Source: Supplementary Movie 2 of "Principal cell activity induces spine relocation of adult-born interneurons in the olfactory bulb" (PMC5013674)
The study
The authors label adult-born granule cells of the mouse olfactory bulb by injecting a GFP-encoding lentivirus into the rostral migratory stream, then follow their dendritic spines by two-photon time-lapse imaging, in living mice and in acute slices.

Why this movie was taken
It is part of the basic description of spines without experimental stimulation, here in an acute slice, where imaging is more stable than in vivo. Left: maximum projection of a two-photon z-stack, showing a spine on an apical dendrite of one granule cell; white is GFP, which fills the cell and marks its shape, not activity. Right: computer tracing of the tracked spine position, not a second image. Other cells in the tissue are unlabelled and invisible. One stack every 5 min, 20 frames; the printed clock runs from 0 to 95 min (the caption says 90 min). Scale bar 1 µm. The cell's age after virus injection is not given for this movie (slices in the study: 14 to 163 days).

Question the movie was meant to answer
Do spines of adult-born granule cells change over minutes to about an hour and a half, and if so, in what way?

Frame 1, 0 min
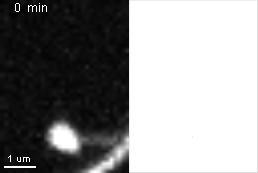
This spine belongs to an adult-born granule cell, an axonless GABAergic interneuron whose precursor reached the olfactory bulb along the rostral migratory stream. Granule cells are known to inhibit mitral and tufted cells largely through spines on their apical dendrites. There, one spine head can receive glutamate from a principal-cell dendrite and release GABA back onto it, so the head serves as both input and output. Where the head sits therefore helps decide which partner the new neuron can contact. Actin filaments shape spines in general and can remodel within minutes, so the experiment asks whether this spine holds its place or changes without imposed stimulation.

At the start, the spine has a mature-looking form: a bulky, slightly elongated head about 1 µm across, joined by a thin neck of roughly 1.3 µm to the parent dendrite passing nearby. The neck is dim because its narrow shaft holds little GFP, whereas the head holds much more cytoplasm. The head carries no obvious filopodium-like extension, though a very fine one could escape detection. GFP shows neither synapses nor activity, and any mitral or tufted partner is unlabelled, so whether this head is connected remains unknown. The tracing has only its starting point.

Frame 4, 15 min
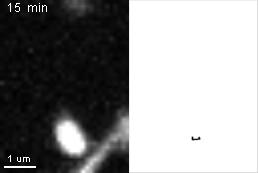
The spine is already remodelling without imposed stimulation. By 5 min its head has put out a thin, filopodium-like process, about half a micrometre long, from the pole opposite the neck. By 10 min this has shrunk to a short stub, and only a faint taper remains at 15 min. Such rapid extension and withdrawal probably reflects a burst of actin polymerisation followed by disassembly, and may let the head sample nearby membrane, though no partner is visible.

The head has also lengthened slightly toward that pole, but has not travelled after the process. Head and dendrite have drawn together instead, and the dendrite moved more: it shifted about 0.4 µm toward the head, while the head edged only about 0.2 µm toward it. The visible neck falls from about 1.3 µm to under half a micrometre. Active neck shortening could do this, but because the dendrite supplies most of the closing, bending of the tissue or tilting in depth is at least as likely. The short track therefore shows little net relocation so far.

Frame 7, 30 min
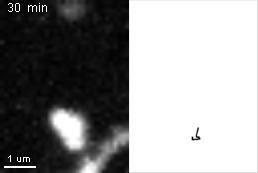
The spine sends out a second, much longer filopodium from the head pole facing away from the dendrite, and its head then begins to move off the dendrite. The process reaches about 1.5 µm within one 5-min interval (at least 0.3 µm/min), a pace that suggests actin polymerisation. By 25 min only a half-micrometre stub remains while the head broadens.

At 30 min the stub is gone and the head's far lobe fills its place, while the GFP-filled head has grown by over a third in area since 20 min. The track jumps about 0.3 µm away from the dendrite, its largest step so far. That step runs roughly 45° off the filopodium's line, so the far lobe follows the process but the head as a whole does so only in part. Probably actin and cytoplasm filled the filopodium's base, drawing that side of the head outward, but independent reshaping or tilt in depth remains possible. The end nearest the dendrite narrows and its gap widens modestly, consistent with the neck yielding, although the dendrite also shifts back.

The first, shorter process had no such follow-up, so extension alone does not ensure relocation.

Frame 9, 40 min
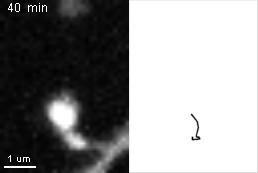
The spine is now relocating its head, carrying most of its volume away from the dendrite and leaving a stretched stalk behind. By 35 min the elongated head has split into a rounded main head and a small trailing lobe, and a third filopodium of roughly 0.7 µm has grown from the far pole. At 40 min that process is gone apart from a faint fringe, and the head has moved about 0.3 µm in roughly the direction it pointed. Total advance since 30 min is about half a micrometre, more than the dendrite's own small shift.

The trailing lobe has dimmed relative to the head, and a thin neck now links it to the dendrite. Cytoplasm is probably flowing forward as actin at the leading pole reorganises, while the rear thins into neck. This second pairing of filopodium and advance strengthens the idea that the process guides the head, but does not prove that it pulls. Relocation could bring the head to a different mitral or tufted dendrite, though none is visible.

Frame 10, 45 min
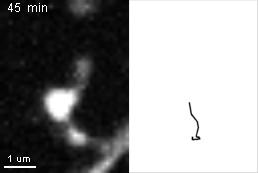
The spine keeps moving its head away from the dendrite while sending out a fourth filopodium, so advance and extension now fall within the same 5-min interval. The head shifts by a little over a third of a micrometre, whereas the dendrite stays nearly in place, which makes tissue drift an unlikely cause. The new process, about 1 µm long, leaves one corner of a head that has become wedge-shaped. It is dim because it holds little GFP-filled cytoplasm, but it looks broader toward its tip than at its base.

The filopodium points within about 30° of the head's path, but because both appear in the same interval, the images cannot tell whether it led the head, followed it or grew independently. Actin probably pushes out both the leading face and the process.

Behind the head, the trailing lobe has barely followed and has rounded into a small swelling, joined to the head by a thinner, dimmer bridge. The neck is probably lengthening here as cytoplasm leaves it, with the lobe as a leftover pocket.

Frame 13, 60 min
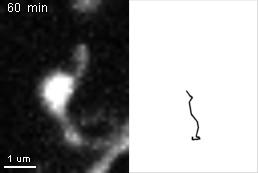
The spine keeps relocating, but more slowly: its head gains only about 0.4 µm over these 15 minutes, roughly what it covered in the previous 5. It now sits about 1.5 µm from where it began, while the dendrite has shifted little.

The filopodium no longer vanishes within minutes. A process persists at the same head corner in every image, reaching about 1.5 µm at 50 min and its greatest length, nearly 1.8 µm, at 55 min. By then its base is almost too dim to see and a GFP-filled swelling sits partway along it, so it has stretched thin while holding a pocket of cytoplasm. By 60 min it is a blunt 1 µm stub. Assuming it is one process, its actin is probably turning over, with growth first ahead of loss and then behind it.

The head first stretches into an oval and moves toward the process, then veers to the other side. Over the whole interval filopodium and advance still share a general direction, which fits guidance, but the veer shows that simple pulling is not the whole cause; the head's own actin probably drives part of the movement.

The trailing lobe flickers in brightness but stays put, and by 60 min a continuous taper joins it to the head. Cytoplasm left behind is probably being drawn out into a longer neck.

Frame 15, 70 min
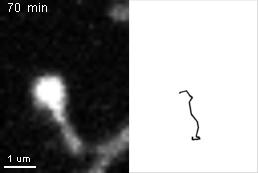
The spine has withdrawn its long-lasting filopodium, and its head has stopped advancing away from the dendrite. The process shrinks from about 1 µm to a dim stub of about 0.6 µm by 65 min and is gone at 70 min, probably because actin disassembly now outpaces growth. Its base does not visibly fill with cytoplasm this time. The head instead shifts sideways, away from the side that bore the process, by about 0.2 µm, mostly in the first 5 minutes. A filopodium lasting some 20 minutes therefore probably need not set the head's next direction, but the step is small: the dendrite wavers by about 0.1 µm and dims in the same images, and a neighbouring GFP-filled structure moves about 1 µm the opposite way. That opposite motion rules out a shared drift, but local tilt or bending of the tissue could contribute.

The head passes through a wedge shape and then rounds up, so its actin is probably still reshaping it even with little net travel. Behind it, the trailing lobe loses most of its swelling and becomes part of a straighter, more even shaft, consistent with leftover cytoplasm being drawn into a longer neck. The head remains about 1.5 µm from its start, so the relocation has been kept so far. Whether contact with a partner holds it there cannot be seen.

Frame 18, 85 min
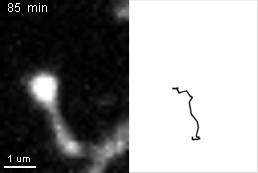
The spine now mostly holds its relocated position while continuing to reshape its head and neck. The head gains about a quarter of a micrometre over 15 minutes, in two small steps with a near-pause between 75 and 80 min. It sits roughly 1.7 µm from its start, but this late gain is no larger than the jitter of neighbouring GFP-filled structures, so it is weak evidence for renewed travel.

The head turns blocky at 75 min, carries a bulge at its neck end at 80 min, and is compact and rounded by 85 min. Its actin is probably still turning over, with cytoplasm moving between the head and upper neck. No distinct filopodium appears, so this reshaping does not require one.

The neck now joins the head abruptly as a long, slender stalk. A bright swelling is again visible near the dendrite, so my earlier idea that the leftover lobe was being absorbed into an even shaft was too simple; cytoplasm probably shifts within the neck. Any contact anchoring the head remains invisible.

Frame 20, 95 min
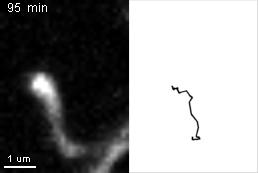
The spine ends the recording still at its new site, but its head is shrinking rather than travelling. The track moves by less than 0.1 µm over these 10 minutes, leaving the head about 1.7 µm from its start, and no filopodium appears.

The compact head at 85 min narrows by 90 min, when a bright bulge sits midway along the neck. By 95 min that bulge is gone, and the head is smaller and elongated, grading into the upper neck, so the abrupt head-neck junction at 85 min was a passing shape. Cytoplasm may have slid from head to neck as the head's actin rearranged, but the neck does not gain what the head loses: head and neck together lose about a fifth of their GFP signal, whereas the dendrite dims by only about a tenth. Some cytoplasm may have returned to the dendrite, or the head may have tilted or moved partly out of the imaged depth; the images cannot separate these.

So in this slice, without imposed stimulation, the spine relocated mainly between about 25 and 60 min, then held that place for over half an hour while still changing shape. That could expose it to a different mitral or tufted dendrite, but GFP cannot show whether a synapse was kept, lost or gained.

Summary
An adult-born granule cell is an axonless inhibitory neuron. Its spine heads are known both to receive glutamate from mitral and tufted cells and to return GABA, so moving a head could change its possible partners. During the first 15 min this spine extends and withdraws a short filopodium, and head and dendrite draw together, mostly because the dendrite shifts. It then grows a second filopodium of about 1.5 µm, mostly withdrawn by 25 min, and a third at 35 min. The head advances away from the dendrite, fastest between 25 and 45 min, leaving a small GFP-filled lobe behind at 35–45 min. Advance slows until 60 min while a filopodium persists at one head corner, longest at 55 min and gone by 70 min. From 70 to 95 min the head drifts only about 0.3 µm, ending roughly 1.7 µm from its start, on a longer stalk. Actin remodelling probably drives these changes, but GFP shows neither actin nor synapses.

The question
For this one spine, yes: it changes within minutes and moves within the hour. Filopodia come and go between successive 5-min images. The head also relocates: it sits near the dendrite at 0 and 30 min, is clearly displaced at 45 min, and remains displaced at 70 and 95 min. Between 25 and 60 min the head moves about 1.2 µm away while the dendrite shifts only about 0.1 µm, so tissue drift cannot explain this, although movement in depth is not measured.

The movie answers the question clearly for this spine, but only partly for the population. A companion movie of a 70-day-old cell in a living mouse shows a spine head staying put for about 75 min and then moving about 3 µm in the next hour, so relocation is not confined to slices. Neither movie shows how common it is, how it depends on cell age, or whether a synapse is lost or gained.

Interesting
First, filopodia preceded head advance around 20–30 and 35–40 min, though the first of these pairs differed by about 45°. The earliest process had no follow-up. The persistent one (45–65 min) pointed within about 30° of the head's path at first, but the head then veered away from it. Filopodia may sample surroundings, with only some contacts guiding movement. Confidence is moderate for the timing and low for guidance. Test: image faster, label principal-cell dendrites, and locally block actin polymerisation.

Second, the head left a lobe behind at 45 min that was partly smoothed into the stalk by 70 min, yet a swelling was back there at 85 min. Between 70 and 85 min the head lost about as much GFP signal as the stalk gained. The neck may lengthen using head cytoplasm and membrane. Confidence is moderate, because tilt and detector saturation could contribute. Test: combine a membrane label with cytosolic GFP and super-resolution imaging.

Third, at 95 min the head is smaller, although position holds. The stalk does not gain what the head loses after 85 min, so cytoplasm may have returned to the dendrite, or part of the head may have left the imaged depth. Position may be stabilised separately from shape, perhaps by adhesion. Confidence is low. Test: measure integrated three-dimensional GFP, and label PSD-95 in the spine head, where glutamate is received, and gephyrin in the partner dendrite, where GABA is received (in mouse, gephyrin clusters lie outside granule-cell spines, facing GABA vesicles within them; PMC4673882).

